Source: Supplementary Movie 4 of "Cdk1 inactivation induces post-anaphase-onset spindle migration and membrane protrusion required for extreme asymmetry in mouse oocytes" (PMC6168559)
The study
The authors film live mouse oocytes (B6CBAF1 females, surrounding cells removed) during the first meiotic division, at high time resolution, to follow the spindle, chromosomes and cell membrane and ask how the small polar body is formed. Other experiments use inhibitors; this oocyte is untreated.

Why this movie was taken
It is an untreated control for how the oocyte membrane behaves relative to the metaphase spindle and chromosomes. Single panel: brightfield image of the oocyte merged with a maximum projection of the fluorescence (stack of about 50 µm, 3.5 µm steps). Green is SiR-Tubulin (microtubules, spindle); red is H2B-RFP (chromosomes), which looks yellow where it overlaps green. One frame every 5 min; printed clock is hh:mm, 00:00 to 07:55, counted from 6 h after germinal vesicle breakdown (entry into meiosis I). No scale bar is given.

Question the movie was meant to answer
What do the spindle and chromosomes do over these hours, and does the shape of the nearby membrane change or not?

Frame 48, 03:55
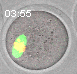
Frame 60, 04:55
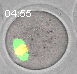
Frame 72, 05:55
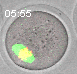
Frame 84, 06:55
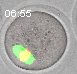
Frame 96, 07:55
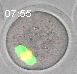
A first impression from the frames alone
The faint cortical shoulder appears ahead of the spindle, and the spindle later stops facing it. Seen: by about 04:00 a slight corner with a flattened stretch beyond it lies beside the leading pole, not beside the chromosomes. It seems to stay at roughly the same place on the cell outline. The spindle slides on beneath it and stops after about 06:25 with its chromosomes roughly opposite. A purely chromatin-induced deformation should be centred on, and travel with, the chromosomes. Inference: the shoulder may mark a cortical domain that exists before the chromosomes arrive, perhaps stiffer or richer in actomyosin, toward which the spindle is drawn or where it becomes trapped. Alternatively, the leading pole may have made it. The deviation is only about 2% of the oocyte radius, so an out-of-plane contour remains a serious alternative.

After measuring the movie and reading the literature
A tiny cell-edge corner trails the moving spindle
In one untreated mouse egg filmed for eight hours, a corner less than a micrometre high appeared in the cell edge beside the front end of the division spindle and then crept the same way, more slowly, until it lay opposite the chromosomes, so it was not a mark that stayed in place.

A mouse egg prepares a lopsided division by bringing its spindle to the cell edge, where chromosomes are known to build an actin-rich cap at a distance. The first reader saw a faint shoulder in the edge ahead of the spindle and asked whether it marks a cortical region present before the chromosomes arrive. The deciding tests, actin, myosin and membrane in 3D, are not available, so the cause is untested.

The shoulder is real in this one oocyte. The outline moves out by about 0.57 px, near 0.7 µm, against frame noise of 0.08 px. A stable corner appears around clock 04:00 at 140°, beside the leading pole (136°) and 17° ahead of the chromosomes. It is also visible, unmarked, in the brightfield panels of Supplementary Figure 3.

It does not stay put. It drifts 14° over four hours in the spindle's direction, at 0.4 of chromosome speed, and ends at the chromosome angle. By the reader's own test this counts against a fixed domain. Two measurements soften that. A weak curvature maximum already lay near 133-136° before frame 44, inside the background. And cytoplasm rotation, about 3°, was measured only in whole degrees on the far side of the cell. A partly moving pattern fits better than a fixed one (0.73 against 0.52), but chromosomes and either pole fit about equally well as the guide.

The second long-metaphase oocyte, Movie 5, has a similarly small bump, but beside or behind the chromosomes. It sat still, even slipping back from 90 to 84°, while the chromosomes advanced, and then jumped to 122°. So a small bump is seen in 2 of 2 such oocytes, a corner ahead of the chromosomes with a smooth lag in 1 of 2. With the spindle removed by nocodazole, a corner sits at the chromosomes, though that oocyte is irregular, and the authors report transient protrusions there in 3 of 16.

The simplest account is a weak dome induced by spindle and chromosomes. That it is the actin cap is inference. The pole may help start it, since a Plk1-dependent cap over the pole is reported, though the same pole sat 1-2 px from the edge for two hours earlier without a stable corner. An out-of-plane edge or refraction remains possible.

The paper says metaphase spindles cause no protrusion. At its scale, up to 18 µm, that stands. The nearest opened paper already shows an actin cap forming as the meiosis I spindle reaches the cortex. What is left is a very small shape change and a possible lag, in one oocyte.

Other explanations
(1) Fixed or pre-existing domain (first reader), about 15%. For: weak curvature maximum near 133-136° before frame 44; corner moves only 0.4 as far as the chromosomes, which end opposite it; patches in Movie 5 stay put for about 20-30 frames. Against: 14° drift with the spindle in Movie 4; early signal within background; in Movie 5 the bump is not ahead of the chromosomes. Passive rotation could hide part of the drift (whole-degree measurement). That a domain attracts or traps the spindle is untested.

(2) Mark made by the leading pole, by contact or signalling, about 20%. For: starts 4° from the pole, flat zone tracks the pole; a Plk1 study shows a cap over the spindle pole in meiosis I. Against: no stable corner while the same pole sat about 1-2 px from the edge in frames 11-36; the corner persists about 30° after the pole has moved on; in Movie 5 the bump is not at the leading pole.

(3) Out-of-plane outline or refraction by the organelle-free spindle zone, about 12%. For: single brightfield plane, coarse pixels, sub-micrometre signal. Against: edge sharpness steady; corner visible in the separate brightfield row of Supp Fig 3a, which is the same recording and so not independent of optics.

(4) Tracking artefact, under 3%: 0.57 px against 0.08 px noise. But isolated K values of 1.25-1.51 occur in metaphase frames of Movies 3, 7 and 13, so one curvature value proves nothing; the evidence is appearance and drift.

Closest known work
Nearest: PMC3690527 (opened, passages): N-WASP and an F-actin cap form over the spindle as it reaches the cortex in late prometaphase I; chromatin acts at a distance through Ran. Same stage and likely cause. Left as new: a sub-micrometre outline change in unlabelled metaphase I cortex, and its partial lag, in one oocyte.

PMC6168559 (source, opened): small transient protrusions beside chromosomes in nocodazole; no metaphase-spindle corner measured.

PMC3179692 (opened, passages): chromosomes or DNA beads induce an actin cap with a myosin II ring; cap protrudes around anaphase II. Meiosis II.

PMC9993042 (opened, passages): Plk1 is needed to establish, not maintain, the polar actin cortex, and the cap lies over the spindle pole in meiosis I. No shape tracking.

PMC8448345 (opened, passages): chromatin-driven polarity and protrusions over DNA clusters in anaphase II.

PMC7125192 (search abstract only): cortical tension in oocytes.

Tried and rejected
First outline refinement gave runaway points and an over-wide text mask; replaced in a check. The '+peak' column of a check is invalid (NaN handling); I used centroids, curves and curvature. Drift and refocusing checked and small; rotation only coarsely measured, on the far side of the cell. Movies 3, 7 and 13: metaphase K 1.25-1.51 in 2-3 frames; in anaphase K was no larger in Movie 7 (1.48 vs 1.51, peak away from the protrusion) and Movie 13's large protrusion was mis-tracked, so the tracker is not a usable positive or negative control there; Movie 3 changed clearly (r-deviation to -2.7 and +1.9 px). A search for published cap memory or lag found nothing direct, which is weak evidence.

